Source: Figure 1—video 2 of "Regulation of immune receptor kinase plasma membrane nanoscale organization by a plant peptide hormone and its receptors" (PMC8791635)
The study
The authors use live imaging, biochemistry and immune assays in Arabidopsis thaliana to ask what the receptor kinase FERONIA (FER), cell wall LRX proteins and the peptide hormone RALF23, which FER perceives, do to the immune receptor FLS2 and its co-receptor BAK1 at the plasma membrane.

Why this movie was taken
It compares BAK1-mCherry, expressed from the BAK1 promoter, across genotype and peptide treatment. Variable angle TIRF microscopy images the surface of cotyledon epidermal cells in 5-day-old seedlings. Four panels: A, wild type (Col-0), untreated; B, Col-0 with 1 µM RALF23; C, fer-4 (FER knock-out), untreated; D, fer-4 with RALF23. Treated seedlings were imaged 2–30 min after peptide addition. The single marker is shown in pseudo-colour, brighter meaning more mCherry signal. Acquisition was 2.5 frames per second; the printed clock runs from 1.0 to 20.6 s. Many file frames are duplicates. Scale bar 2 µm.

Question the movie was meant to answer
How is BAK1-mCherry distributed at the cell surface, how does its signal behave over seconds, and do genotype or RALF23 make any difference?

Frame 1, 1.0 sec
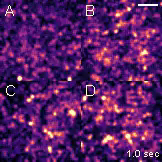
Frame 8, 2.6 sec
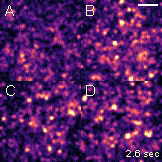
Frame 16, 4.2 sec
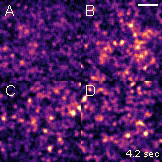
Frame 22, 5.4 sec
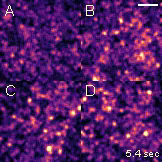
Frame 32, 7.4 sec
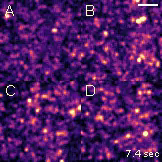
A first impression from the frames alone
RALF23-treated wild type resembles fer-4 in abundance of bright foci but wild type in their persistence. Untreated wild type starts with few bright foci; the other three start rich. Yet the refinding values in the summary group by genotype (about 55-58% at 2 s in fer-4, 26-34% in wild type). If real, how much BAK1 gathers and how long it stays are separately controlled, and RALF23 does not simply mimic loss of FER: acute peptide might change recruitment, while the mutant has a chronically altered wall or trafficking. One area per condition and differing signal strength make this tentative.

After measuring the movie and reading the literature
RALF23 brightens BAK1 spots without fixing them
In the one wild-type area filmed after RALF23 treatment, BAK1 spots were brighter than in the one untreated area beside it but changed almost as quickly, whereas in both areas lacking the receptor FERONIA much of the spot pattern stayed in place for eight seconds or more.

The test this claim most needs, persistence across replicate cells, could not be run: the movie has one area per condition. What follows is seen in 1 RALF23-treated wild-type area, 2 untreated wild-type areas, 2 fer-4 areas and 1 lrx3/4/5 area. Cause and mechanism are untested.

BAK1 is a co-receptor shared by many plant receptors. The paper argues that losing FERONIA and adding RALF23 both make it more clustered and static. The first reader saw that treated wild type has as many bright foci as fer-4 but that they do not last.

The persistence half holds for these areas. With duplicates removed, I divided image self-correlation at each lag by that one frame apart, so noise cancels. At 2 s untreated and treated wild type give 0.66 and 0.68, fer-4 0.84 and 0.85; at 8 s treated wild type gives 0.32 and fer-4 0.65. Matching foci, adding noise, clipping or deleting static sites leaves the gap, and nothing drifts. The measure tracks injected dwell, though it misses 4 s dwell, and recovers RALF23's known effect on FLS2.

Several results count against a clean 'wild-type persistence'. Treated wild type exceeds the second untreated area at 2 and 4 s, and with the standing pattern removed it equals fer-4. Its share of tracks of at least 4 s is intermediate. It resembles wild type only at about 8 s and beyond.

Abundance is weaker. Raw counts put treated wild type with fer-4, but the panel is brighter; by the paper's clustering index it is 3.6, against 3.2 untreated, about 5 in fer-4, and 3.6 in the other movie's untreated area. Whole-movie counts above 4 robust SD do match fer-4.

The paper plots clustering for 20-23 cells per condition, with treated wild type equal to fer-4. It did not track BAK1, yet writes that RALF23 'stabilized' its organisation, citing this movie and a kymograph with a steady stripe. A chosen line in panel B also shows a stripe.

Most likely (inference, about 57%) panel B is a brighter, weakly responding area: two untreated areas also differ beyond their within-area error. A true split between acute peptide and lasting loss of FERONIA or LRX3/4/5 is about 25%. Nearest papers opened are the source, PMC13534476 and PMC5256950; seven searches found no such split reported.

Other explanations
1. Genuine split (about 25%): acute RALF23 raises clustering, long immobilisation needs chronic FER/LRX loss. FOR: robust long-lag gap; lrx3/4/5 exceeds B at 8 s by 0.20 [0.04-0.33]. AGAINST: 1 area; intermediate SCI; B intermediate in persistence at 2-4 s; Fig 4B.
2. RALF23 does stabilise BAK1, as the paper states, but partially or weakly in this area (about 10%; overlaps the best reading). FOR: Fig 4B, 4C; prolonged transient component in B; injecting only 6 foci of 10 s dwell into A gives 0.71, close to B's 0.70, so a few stabilised foci could hide in the 2 s ratio. AGAINST: at 8-12 s B is not above A. Timing alone is unlikely: Fig 4-figure supplement 5B shows raised SCI through 5-25 min.
3. Static non-BAK1 background in fer-4, such as wall fluorescence (about 4%). FOR: the genotype gap largely vanishes once the time-mean is removed (C-B 0.01 at 2 s), so it lies in standing signal. AGAINST: it survives removal of the 4 most persistent sites; lrx3/4/5 shows it. Not excluded.
4. Signal-to-noise or brightness artefact (about 2%). AGAINST; B is as bright as D yet less persistent.
5. Drift, codec or duplicates (about 2%). AGAINST: checks.

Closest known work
Nearest: PMC8791635 (source, opened): same experiment; equal SCI for RALF23-WT and fer-4; claims stabilisation; no dwell measure. Left as new: one area in which RALF23-treated BAK1 lacks fer-4-like persistence at 8 s.
PMC13534476 (opened at passages): sptPALM of BAK1-mEos3.2, lower mobility in hir2, modest reduction by flg22, clustering analysed separately; different mutant and ligand.
PMC5256950 (opened at passages): SERK3/BAK1-mCherry nanoclusters in roots, density not changed by brassinosteroid, separate FRAP mobility; no FER or RALF.
PMC6601011 (abstract only): cell wall regulates nanodomain size and dynamics; not BAK1/RALF. PMC11268883 (abstract only): FLS2 phosphorylation and dynamics after flg22. PMC5656322 (abstract only): BAK1 needed for RALF1 root response.
None of seven searches returned a report of RALF-induced BAK1 clustering without added persistence.

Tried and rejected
Drift: none. Noise, brightness, filter size, movie half and a few dominant foci: each changed the gap little. Different processing or pixel size: frame-difference correlation is near-identical in A-D (0.70-0.71 at 1 px in y). A check's lag values were inflated for the second movie by printed labels inside the mask and were replaced. Weak brightness-matched foci (DoG 35-50) separate genotypes less: 4.8 s A 0.18, B 0.20, C 0.30, D 0.27.
Positive control: 12 spots injected into A raise the 2 s/0.4 s ratio with dwell (0.53 at 1.2 s, 0.66 at 4 s, 0.73 at 10 s, 0.79 static; diffusing 0.61; A itself 0.66). Limits: 4 s dwell is indistinguishable from plain A, and even 12 static spots do not reach fer-4's 0.84.
FLS2-GFP, 4.8 s/0.2 s ratio: Col-0 0.67 to 0.28 with RALF23; fer-4 0.33 to 0.26; other movie Col-0 0.54 vs fer-4 0.42 (track overlays masked).

